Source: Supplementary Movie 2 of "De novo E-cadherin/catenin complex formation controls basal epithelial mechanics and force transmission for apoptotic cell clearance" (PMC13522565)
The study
The authors film the outer surface epithelium (enveloping layer) of living zebrafish embryos around blastula to gastrula stages, and ask how epithelial cells deal with dying cells and what the adhesion receptor E-cadherin does in this.

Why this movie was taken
It belongs to the basic description of epithelial cells near apoptotic cells, apparently without any E-cadherin perturbation. Embryos are most likely Tg(actb2:Lifeact-GFP), so cyan reports F-actin. Red is the membrane marker Lyn-tdTomato, made mosaically in a subset of embryonic cells together with the pro-apoptotic protein Bax (Bax+ cells), so red marks apoptotic cells and material derived from them. Single panel, confocal fluorescence overlay. The printed clock runs from 0 to 85 min; the exact frame interval is not stated for this movie. Scale bar 20 µm.

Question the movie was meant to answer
How do the epithelial cells and the red material behave relative to each other over time, and does the outline or area of the epithelial cells change?

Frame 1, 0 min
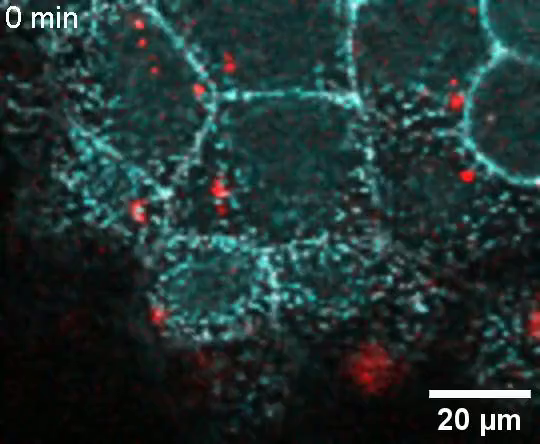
The enveloping layer is the flat, one-cell-thick epithelium that seals the early zebrafish embryo over the loosely packed deep cells. Its cells hold together through E-cadherin and tight junctions, backed by a belt of cortical F-actin, while F-actin puncta stud their apical domain at these stages (PMC6704121). Other work has shown that, before professional phagocytes exist, these cells clear dying neighbours by extending actin-rich phagocytic cups, and also push apoptotic particles around with basal protrusions. Here Bax kills a scattered subset of cells, so Lyn-tdTomato marks their remains, and the experiment asks how the epithelial cells and this debris affect each other.

At the start the sheet is intact. Lifeact outlines polygonal cells, the central one about 44 by 31 µm, with continuous junctions. Toward the lower cells the outlines give way to dense actin puncta, probably because the curved embryo brings the apical surface into the focal plane there. The dying cells have already fragmented: pieces of about 2–4.5 µm, some clustered, lie within cell outlines or beside junctions, including a pair in the central cell. A blurred body about 10 µm wide is probably a larger apoptotic remnant out of focus. One plane cannot show whether fragments are engulfed or lie beneath the cells, and no Lifeact cup clearly encloses one.

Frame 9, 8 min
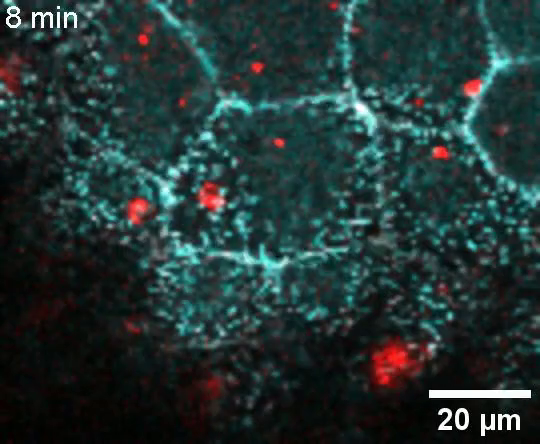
The sheet holds its shape while the debris splits into two behaviours: larger pieces stay put and small ones wander. The cluster in the central cell moves only about 2 µm and goes from a lobed pair to one rounder body roughly 5 µm across, as its lower piece joins it or slips out of the plane. Its counterpart across the left junction also stays near its starting place and looks rounder. Such anchoring would fit bodies held by, or already inside, an epithelial cell, but no continuous Lifeact cup surrounds either, so uptake remains a guess.

By contrast, a fragment beside the rounded right-hand cell ends about 6 µm away from that junction, and a small particle appears within the central cell's outline by 6 min and persists. Basal protrusions could push such pieces, though drift in the underlying space is equally possible.

The central cell's outline and area barely change; its lower junction sharpens, probably through a focal shift rather than new actin assembly.

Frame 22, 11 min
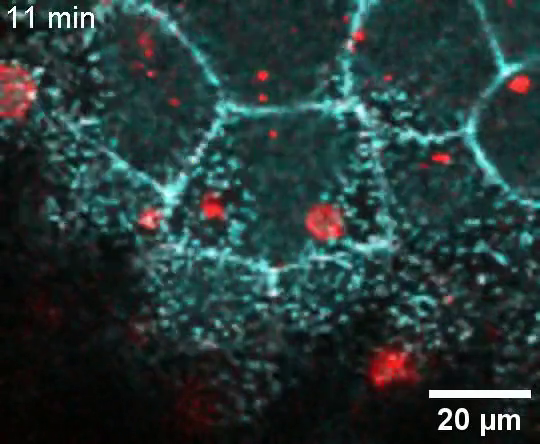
A large apoptotic body has arrived at the central epithelial cell, the first substantial change in its debris load. It lies inside the cell's outline near the lower right junctions, where no such body was visible at 8 min. At 10 min it is about 7 µm across, with Lifeact clumps over its lower right side; by 11 min the clumps have thinned and it is a sharp-edged body about 8 µm across, fitting a membrane-bound fragment of a dying cell. It probably rose from the deep-cell space or was pushed in beneath the sheet. The brief Lifeact could be a cup closing, the fragment's own actin or overlapping apical puncta; no closed cup is seen.

The cell has not clearly responded in shape: its corners shift only 1–2 µm and its junctions stay continuous. The authors' outline, drawn at 8 min just before the arrival, encloses about 1,230 µm². The older body on its left stays nearly in place.

At the rounded right-hand cell, the fragment outside its junction lies across the junction at 10 min and inside its outline by 11 min, about 9 µm from where it started. It probably passed beneath the intact junction, which would favour basal transport over firm capture.

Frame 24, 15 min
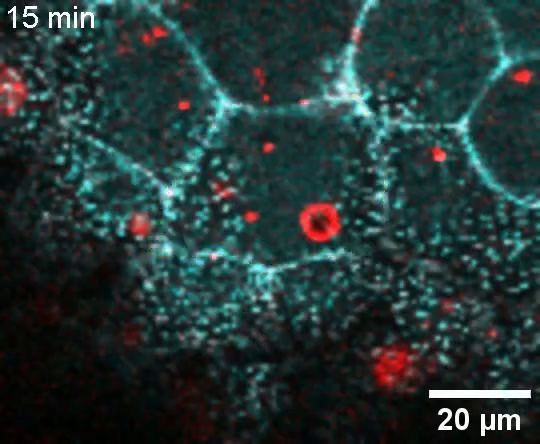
The large apoptotic body now looks settled within the central epithelial cell: it moves only 1–2 µm and appears as a sharp Lyn-tdTomato ring, about 8 µm across, around a dark lumen. Lifeact at its centre falls to less than half between 11 and 15 min, from the level of the surrounding cytoplasm to well below it, while the surroundings dim only slightly. Lyn-tdTomato at the centre falls too, so the section probably now crosses the middle of a membrane-bound remnant, with clearing of its contents possible as well. The cell's diffuse Lifeact signal surrounds the ring, favouring a body inside the cell or deeply indenting it from below. No continuous actin coat is visible, as expected if a phagosome has already closed and shed its actin, but closure was not seen.

The older body on the left is replaced by a faint irregular piece and a compact fragment 4–8 µm from its former position, so it either broke up or left the plane; my earlier anchoring idea is weakened.

Near the upper right vertex, a diffuse Lyn-tdTomato patch appears briefly, then Lifeact thickens there, perhaps a protrusion or cup meeting debris. The visible outline barely changes, though the lower right corner fades.

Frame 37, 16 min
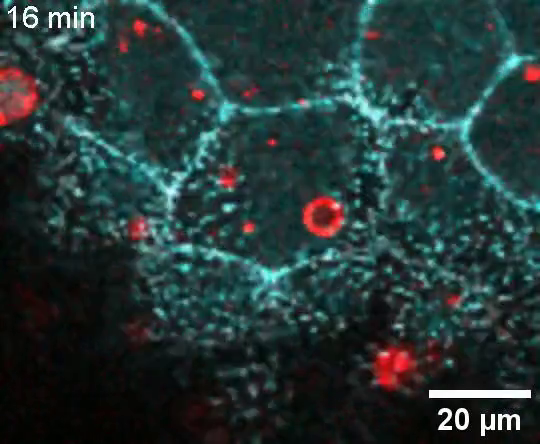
The central epithelial cell is holding its large apoptotic body without visibly changing its own shape. The Lyn-tdTomato ring stays about 8 µm across and shifts only about 1 µm, while the lower junction bows outward by 1–2 µm. Its thinner rim and wider lumen more likely reflect a section nearer its middle than digestion, which would be surprising within a minute. Lifeact still forms no continuous coat, so a closed phagosome and a deep basal indentation both remain possible.

The smaller debris is more mobile: two fragments in the cell's left half each move 2–3 µm. The upper one goes from irregular to compact, so the earlier apparent break-up may have been movement through the focal plane.

At the upper right vertex, the Lifeact thickening spreads into puncta and along the short junction without enclosing debris, weakening my cup idea. The authors' outline at 15 min, after the body's arrival, encloses about 1,240 µm² against 1,230 at 8 min. Gaining a body about 8 µm wide therefore left the cell's area unchanged.

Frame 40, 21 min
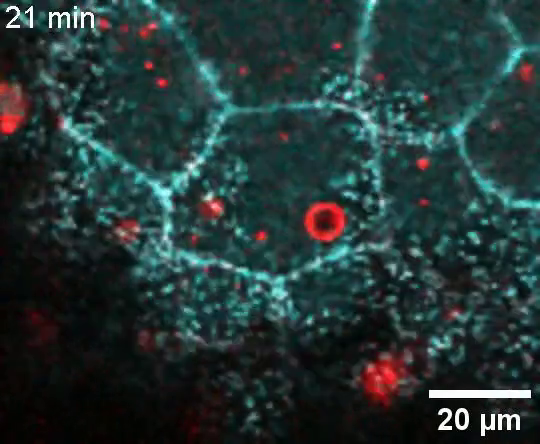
The central epithelial cell keeps its large apoptotic body in place while a smaller fragment is displaced inside the same outline, so their mobility depends on their surroundings and not on the cell as a whole. The Lyn-tdTomato ring shifts only about 1 µm and stays about 8 µm wide. Its rim thickens again, supporting a change of section over digestion.

The fragment near the left junction barely moves until 18 min, then jumps 5–6 µm toward the lower junction by 20 min and stops. From 18 min, Lifeact puncta touch its edge, on changing sides. A protrusion may be pushing it or a partial cup gripping it, but no cup closes, and this region is rich in apical puncta that could overlap by chance.

At the upper right vertex, the Lifeact thickening resolves into a smooth, curved junction, further weakening a cup there. The right side and lower right corner are now easier to trace, and the cell's area shows no clear change.

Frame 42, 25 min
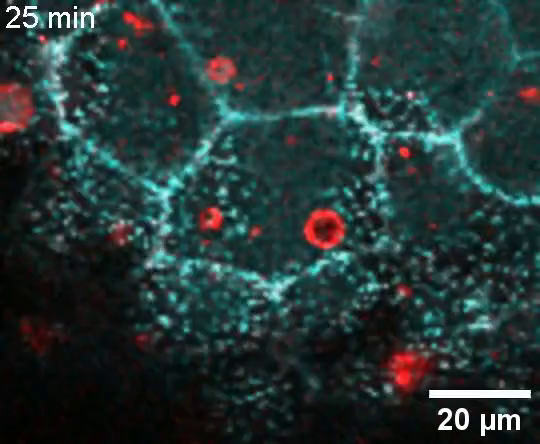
The central epithelial cell still holds its large apoptotic body, and a second body inside its outline now looks settled too. The Lyn-tdTomato ring stays about 8 µm wide and shifts 1–2 µm in the same direction as the lower vertex, so cell and body probably move together. The left fragment moves about 2 µm and now shows a rim around an off-centre lumen, suggesting a vesicle cut nearer its middle. Lifeact puncta flank it on one side, but no cup closes, so uptake remains unproven.

Debris is still arriving elsewhere. By 25 min a body about 6 µm across lies in the upper neighbour, against its intact junction with the left neighbour; it probably rose from below. Right of the central cell, a fragment travels about 4 µm toward their shared junction, mostly before 23 min.

The central cell keeps its polygonal outline, but its lower right border breaks into apical puncta again, probably through a focal shift, so small area changes cannot be excluded.

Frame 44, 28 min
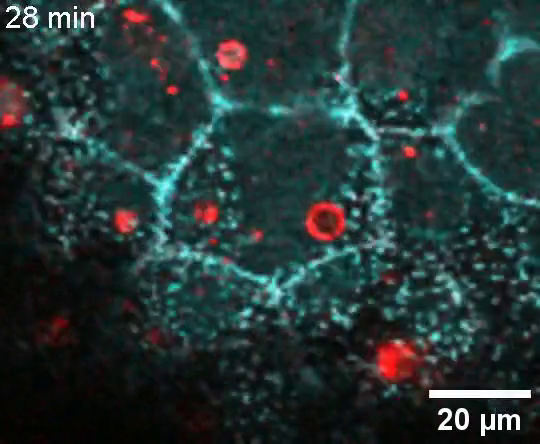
The central epithelial cell still holds its large apoptotic body, while bodies in its neighbours keep shifting. The Lyn-tdTomato ring moves 1–2 µm and stays about 8 µm wide, with no Lifeact coat and no sign of digestion. The smaller body beside the left junction loses its clear lumen and becomes two unequal lobes. Lifeact overlaps its edge at 26 min, but this is gone two minutes later, so brief contact or overlap with apical actin explains it better than a forming cup.

In the upper neighbour, the newly arrived body moves 3–4 µm away from the intact junction, mostly by 26 min, so it was not firmly held there. In the lower left neighbour, a faint body sharpens into a bright one about 5 µm across; it probably rose into the section, though refocusing could do the same.

The central cell's lower right border is continuous again, supporting a focal cause for its earlier fading. Its outline and area show no clear change.

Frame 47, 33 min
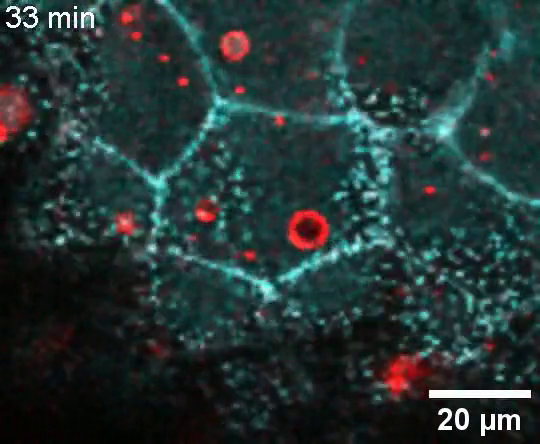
The large apoptotic body now moves independently of the central epithelial cell. The Lyn-tdTomato ring drifts steadily by nearly 4 µm, parallel to the lower right junction and toward the lower vertex, while the cell's corners move only about 1 µm, so my idea that cell and body travel together looks too simple. Cytoplasmic transport of a phagosome or sliding beneath the cell could do this. Its width stays about 8 µm while Lifeact in its lumen falls to about a quarter of the surrounding cytoplasm, which fits contents being lost or quenched; but Lyn-tdTomato in the lumen dims too, and no Lifeact coat is visible, so neither uptake nor digestion is shown.

The smaller left body swings about 3 µm and returns, perhaps loosely confined. Loose debris moves faster: in the right neighbour a fragment travels 4–5 µm by 31 min, then 6–7 µm more, away from the upper junction.

The rounded right-hand cell's upper left border changes from curved and interrupted to straighter and continuous, through shape change or focus. The central outline persists, but puncta blur its right border, so area appears roughly unchanged.

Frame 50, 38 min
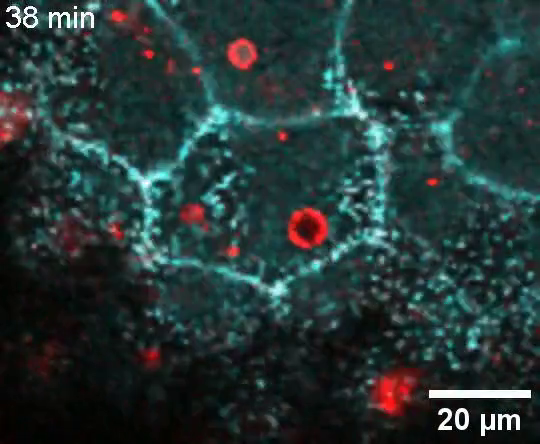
The central epithelial cell shifts its left side slightly outward, and the smaller debris there goes with it while the large apoptotic body ends where it was. From 35 min, its left vertex moves about 2 µm outward; the smaller left body shifts about 3 µm and a particle near the lower junction 4–5 µm the same way, mostly by 36 min. This may be local cytoplasmic or basal flow carrying debris along. The Lyn-tdTomato ring is displaced by only 1–2 µm in that direction and returns, still about 8 µm wide, so its earlier drift has stopped. Apart from this modest reshaping, the cell's area looks unchanged.

Across the left junction, the neighbour's body meets a hazy Lifeact patch at 36 min, then shrinks to a small, irregular piece by 38 min. A protrusion could have moved it, but one brief contact proves neither pushing nor uptake; sinking below the plane is as likely.

The rounded right-hand cell's border fades and curves again, so its earlier straightening was probably focal.

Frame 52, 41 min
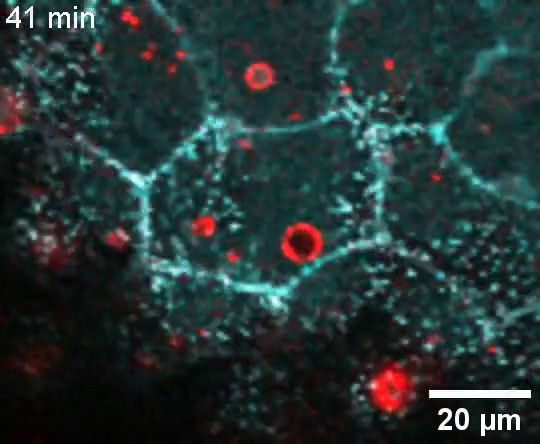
The central epithelial cell now has its large apoptotic body close against the lower right junction, after that body started moving again. The Lyn-tdTomato ring travels about 3 µm, mostly after 40 min, stays about 8 µm wide and stops short of crossing, so I was premature in saying its drift had stopped. The upper neighbour's body moves 5–6 µm in a similar direction, almost all after 40 min, while nearby corners shift only 1–2 µm. Shared flow below or within the cells could carry both, but embryo motion may contribute.

A small particle takes a different path, running 7–8 µm along the inside of the upper junction to the upper left vertex, where Lifeact strands lie beside it. Active transport is plausible, though no protrusion visibly pushes or captures it.

The cell's upper border moves slightly inward while its lower right border bows inward and becomes smoother, so it reshapes modestly, with no clear net change in area. No Lifeact coat forms around the large body.

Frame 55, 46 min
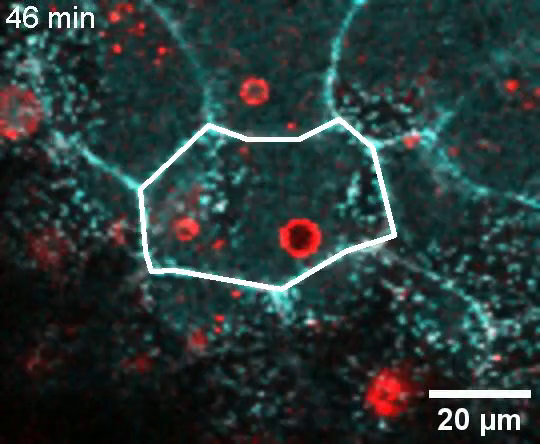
The central epithelial cell still carries its debris without a clear loss of area, and new material is beginning to enter the plane in its left half. A faint haze of Lyn-tdTomato appears there at 43 min and is stronger at 45 and 46 min, probably a larger remnant just outside the plane.

The large apoptotic body has backed away from the lower right junction. The Lyn-tdTomato ring retreats 2–3 µm by 43 min, returns about half that distance, and stays about 8 µm wide, so its earlier approach was probably local jostling, not the start of passage into the neighbour. The smaller left body and the particle beside it both move 3–4 µm, mostly by 43 min and partly toward the left junction, probably in shared cytoplasmic or basal flow. No Lifeact cup closes around any of them. The small particle near the upper left vertex lingers within about 2 µm and fades, so capture there remains unproven.

After 45 min, the upper border shifts inward by 1–2 µm as the upper neighbour's body moves about 3 µm the same way, perhaps through tissue motion. The authors' second starting outline, at 46 min, encloses about 1,250 µm², close to their 1,240 at 15 min.

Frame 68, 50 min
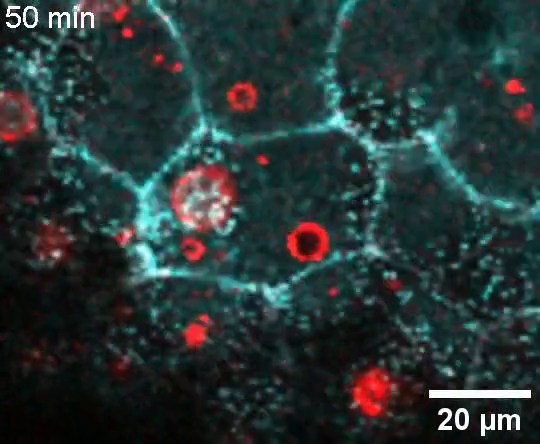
The central epithelial cell now faces a far larger piece of debris. At 48 min the diffuse Lyn-tdTomato haze in its left half has condensed into an irregular, Lifeact-rich mass about 8 µm across against the left junction. By 50 min a round apoptotic body about 13 µm across lies roughly 7 µm farther into the cell, with a Lyn-tdTomato rim and bright, coarse Lifeact clumps inside. It grows as it sharpens, so it probably rose from just beneath the plane. The clumps may be the dying cell's own actin, or an epithelial cup or apical puncta seen across it; the earlier large body also arrived with Lifeact over it that thinned within minutes. No continuous cup surrounds the newcomer, so uptake is not shown.

The smaller left body sits about 4 µm nearer the lower junction, possibly displaced by the newcomer, whereas the older ring moves only 1–2 µm. At 50 min Lifeact thickens along the left junction and lower left corner, fitting local actin assembly or protrusions, though a focal shift could contribute.

The cell accommodates this without a clear change in area, still roughly 1,250 µm²: its lower right corner lies 4–5 µm inward, while its upper border is less indented.

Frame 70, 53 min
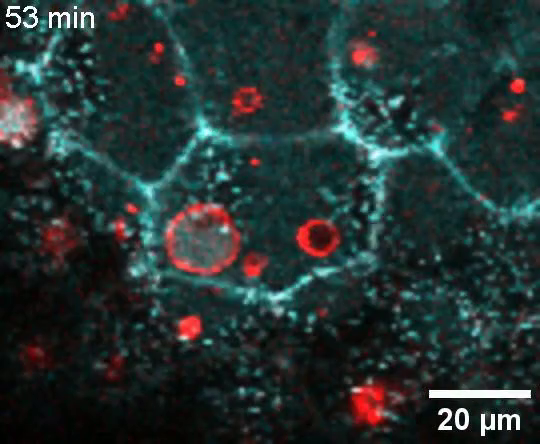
The central epithelial cell's newest and largest apoptotic body is now sweeping across it. The body travels about 8 µm to the lower junction, at least half of this by 51 min, while the cell's corners shift by 2 µm or less, so it moves relative to the cell. The smaller body in its path goes about 12 µm sideways, touching the large rim at 51 min and separating by 53 min; it was probably shoved aside, though shared flow could contribute. The older ring moves only 2 µm.

The large body's interior changes from coarse Lifeact puncta to a fairly even fill inside a sharper Lyn-tdTomato rim, favouring retained cytoplasm of the dying cell over overlapping epithelial puncta. The older ring stays dark inside, perhaps having lost or degraded its contents.

Lifeact puncta lie behind the moving body, so epithelial protrusions might push it, but no cup encloses it. The lower left Lifeact thickening has faded. Cell area shows no clear change.

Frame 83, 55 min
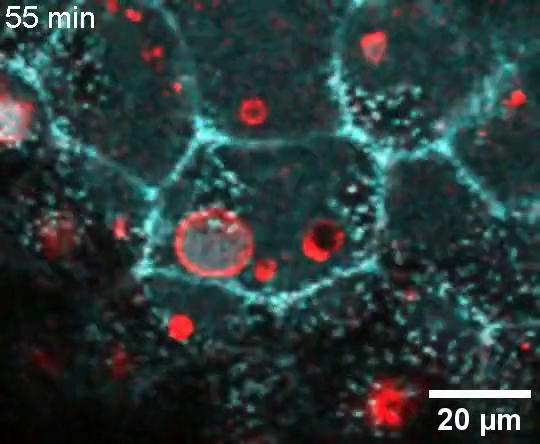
The sweep across the central epithelial cell has nearly stopped: its largest apoptotic body moves 2–3 µm, away from the left junction, against 8 µm before. The smaller body beside it shifts about 2 µm the same way, while nearby corners move about 1 µm in a similar direction, so tissue motion explains part of this. The large body is slightly wider and flatter, about 16 by 14 µm, perhaps pressed against the lower junction it abuts. Lifeact puncta sit on its upper edge, and a string of them runs back to the upper left vertex. A protrusion could be touching it there, but overlapping apical puncta would look alike, and no cup surrounds it.

In the older ring, Lyn-tdTomato now forms a thick crescent beside an off-centre dark lumen. Rotation of an uneven remnant, or a different section through it, could do this, so the dark lumen alone is weak evidence for degradation.

The lower right border straightens and junctions sharpen across the lower sheet, probably partly through focus. The authors' outline at 53 min, after the large body came into the plane, encloses about 1,290 µm² against 1,250 at 46 min. That 3% difference is within tracing error, so this arrival, like the first, left the cell's area nearly unchanged.

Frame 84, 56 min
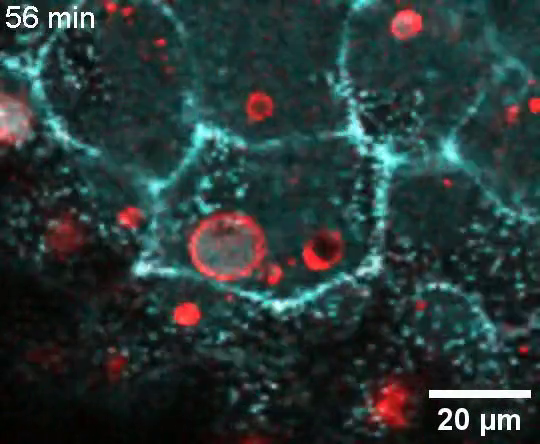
The central epithelial cell's largest apoptotic body is still creeping along the lower junction, so I was too quick to say its sweep had nearly stopped. It moves another 2–3 µm away from the left junction while most corners shift by 1 µm or less, so tissue motion explains little of this step. The smaller body ahead moves about 2 µm the same way, and faint Lyn-tdTomato material now bridges the gap, fitting renewed contact and pushing.

A short Lifeact streak sits behind the large body's upper left rim, where a protrusion could push it, but apical puncta would look similar and no cup forms. The older ring moves about 2 µm toward the lower junction and keeps its crescent orientation, so it is not tumbling freely.

In the upper right neighbour, a body travels about 8 µm and rounds up, showing that debris moves at very different speeds. The left junction fades, probably through focus. The central cell's area, near 1,300 µm², is unchanged within tracing error.

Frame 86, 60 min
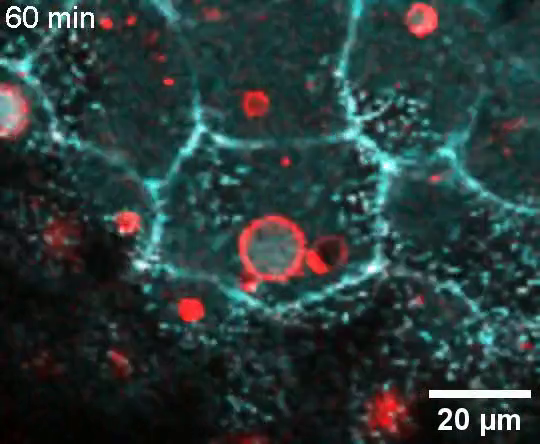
The central epithelial cell's largest apoptotic body speeds up again, now moving until it meets the older one. It travels about 9 µm away from the left junction, some 6 µm of this after 58 min, while the cell's corners and the debris across the left junction shift only 1–2 µm, so the movement is local. The older body barely moves when touched and may act as an obstacle.

The smaller body meets the large rim by 58 min; by 60 min, what is probably the same piece lies behind it, about 5 µm back. The large body apparently slid or rolled past it, so simple pushing, as I proposed, is too simple. The Lifeact streak behind the rim does not follow, weakening a protrusion there as the driver; flow or transport outside the section remains possible.

The older body looks like a dense Lyn-tdTomato cap beside a dim-rimmed dark compartment, possibly two joined vesicles. No Lifeact cup forms, and cell area shows no clear change.

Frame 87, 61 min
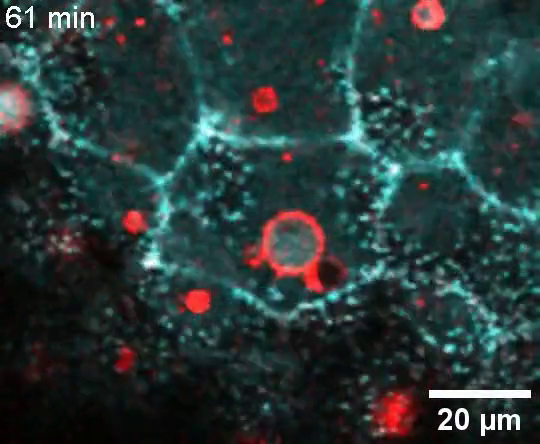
The central epithelial cell's apoptotic bodies now turn together as a joined cluster. The largest body travels about 4 µm toward the right border, roughly 1–2 µm of which matches the shift of nearby corners and debris. Meanwhile, the small piece climbs around its left side and the older body swings about 4 µm toward the lower right junction. Both sweep around the large rim in the same direction by 30–40°, and the older body's dense cap turns the same way, now continuous with the large Lyn-tdTomato rim. The remnants therefore probably adhere and roll as a unit, inside the cell or beneath it. The small piece had passed around the rim in this same sense before 60 min, the sense expected of a body rolling along the lower junction, though independent pieces jostled by flow could mimic this. The older body gives way, so my obstacle idea is weakened.

No Lifeact cup or streak tracks the cluster, leaving its driving force unknown. The cell keeps its polygonal shape, but puncta obscure the right border and lower right corner, so area is only roughly unchanged.

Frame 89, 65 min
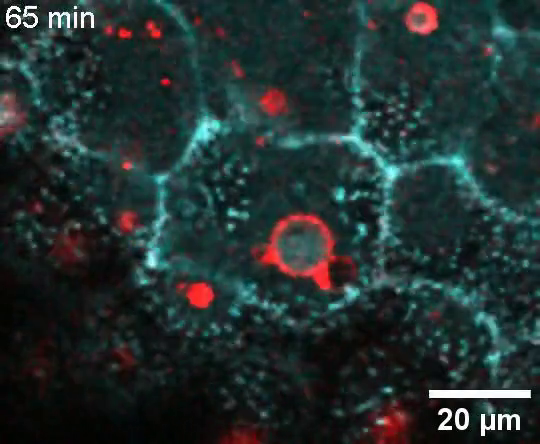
The central epithelial cell's joined apoptotic cluster stops turning but stays together, strengthening the idea that its pieces adhere. The largest body, the small piece on its left and the older body each move only 1.5–2 µm toward the right border while most nearby corners shift by less than 1 µm, and their arrangement barely rotates. The Lyn-tdTomato cap still bridges the two larger bodies. The large body keeps its even fill and the older one its dark compartment, so neither shows visible digestion; no Lifeact cup encloses the group.

A small particle runs about 5 µm along the inside of the upper junction, mostly by 63 min, then rests there. Beside it the junction's left half loses its Lifeact line, with a hazy patch in the upper neighbour. A local protrusion or actin remodelling is possible, but a focal shift is likelier, and junction opening is not shown.

The right border becomes continuous while the lower vertex dissolves into puncta farther out. Tracing gives about 1,300 µm² at 61 min and 1,370 at 65, a possible start of spreading, but the lower border is too faint to trust a 5% step.

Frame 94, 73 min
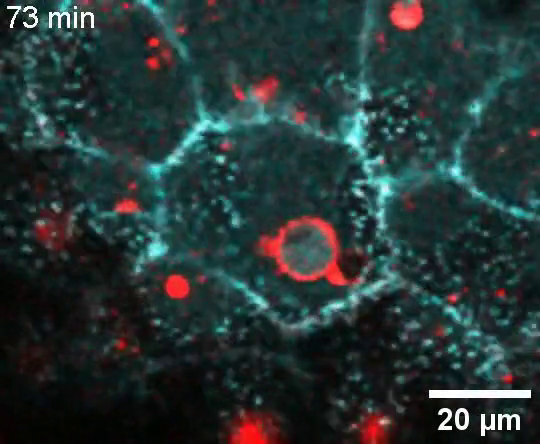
The central epithelial cell bulges into its upper neighbour while still carrying its joined apoptotic cluster. The middle of the upper junction arches outward by about 4 µm, mostly after 68 min, while its end vertices move about 1 µm or less. Its Lifeact line is complete again, so the earlier gap was not a lasting opening. A hazy Lifeact patch returns by 70 min between the junction and the neighbour's debris, which changes from round to wedge-shaped. This recurrence makes a protrusion more plausible than I allowed, but no cup encloses the debris and focus still varies.

The cluster shifts only 1–2 µm and keeps its arrangement, so its pieces probably adhere. Smaller debris moves separately: a particle retraces 6–7 µm toward the upper left vertex, and the body outside the lower left border moves 4–5 µm away from the cluster, mostly after 70 min.

The lower border is clearer. The central cell's area is now 1,400–1,470 µm², about a tenth above the authors' 1,290 at 53 min, so it has probably begun to spread, although the transient bulge contributes and focus varies.

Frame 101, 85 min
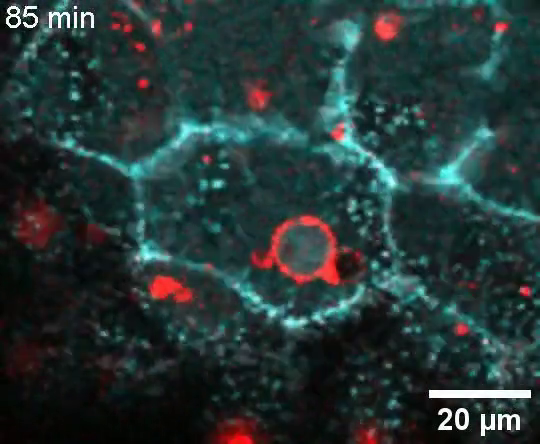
The central epithelial cell ends wider and flatter without losing area, still holding its large apoptotic cluster. Its left vertex moves 4–5 µm outward, mostly between 76 and 81 min, while its right side moves 1–2 µm the opposite way. The upper bulge flattens by 76 min, so it was transient. Area stays at roughly 1,450 µm², no smaller than at 73 min although the bulge has gone. This is about 13% above the authors' 1,290 at 53 min, whereas their outlines varied by only about 5% from 8 to 53 min, so most of the clear spreading came in the last half hour, though focus and tracing limit this.

The cluster stays within 1 µm of its place, so the moving left side does not drag it. Its small left piece swings about 3 µm downward and separates slightly by 81 min, suggesting loose adhesion. The large body keeps its even fill.

By 85 min, Lifeact broadens into ribbons along the upper border, and a fragment from the upper neighbour reaches the upper right vertex among them. These may be basal protrusions contacting debris, but fewer apical puncta there also suggest a deeper section. No closed cup forms, so uptake remains unproven.

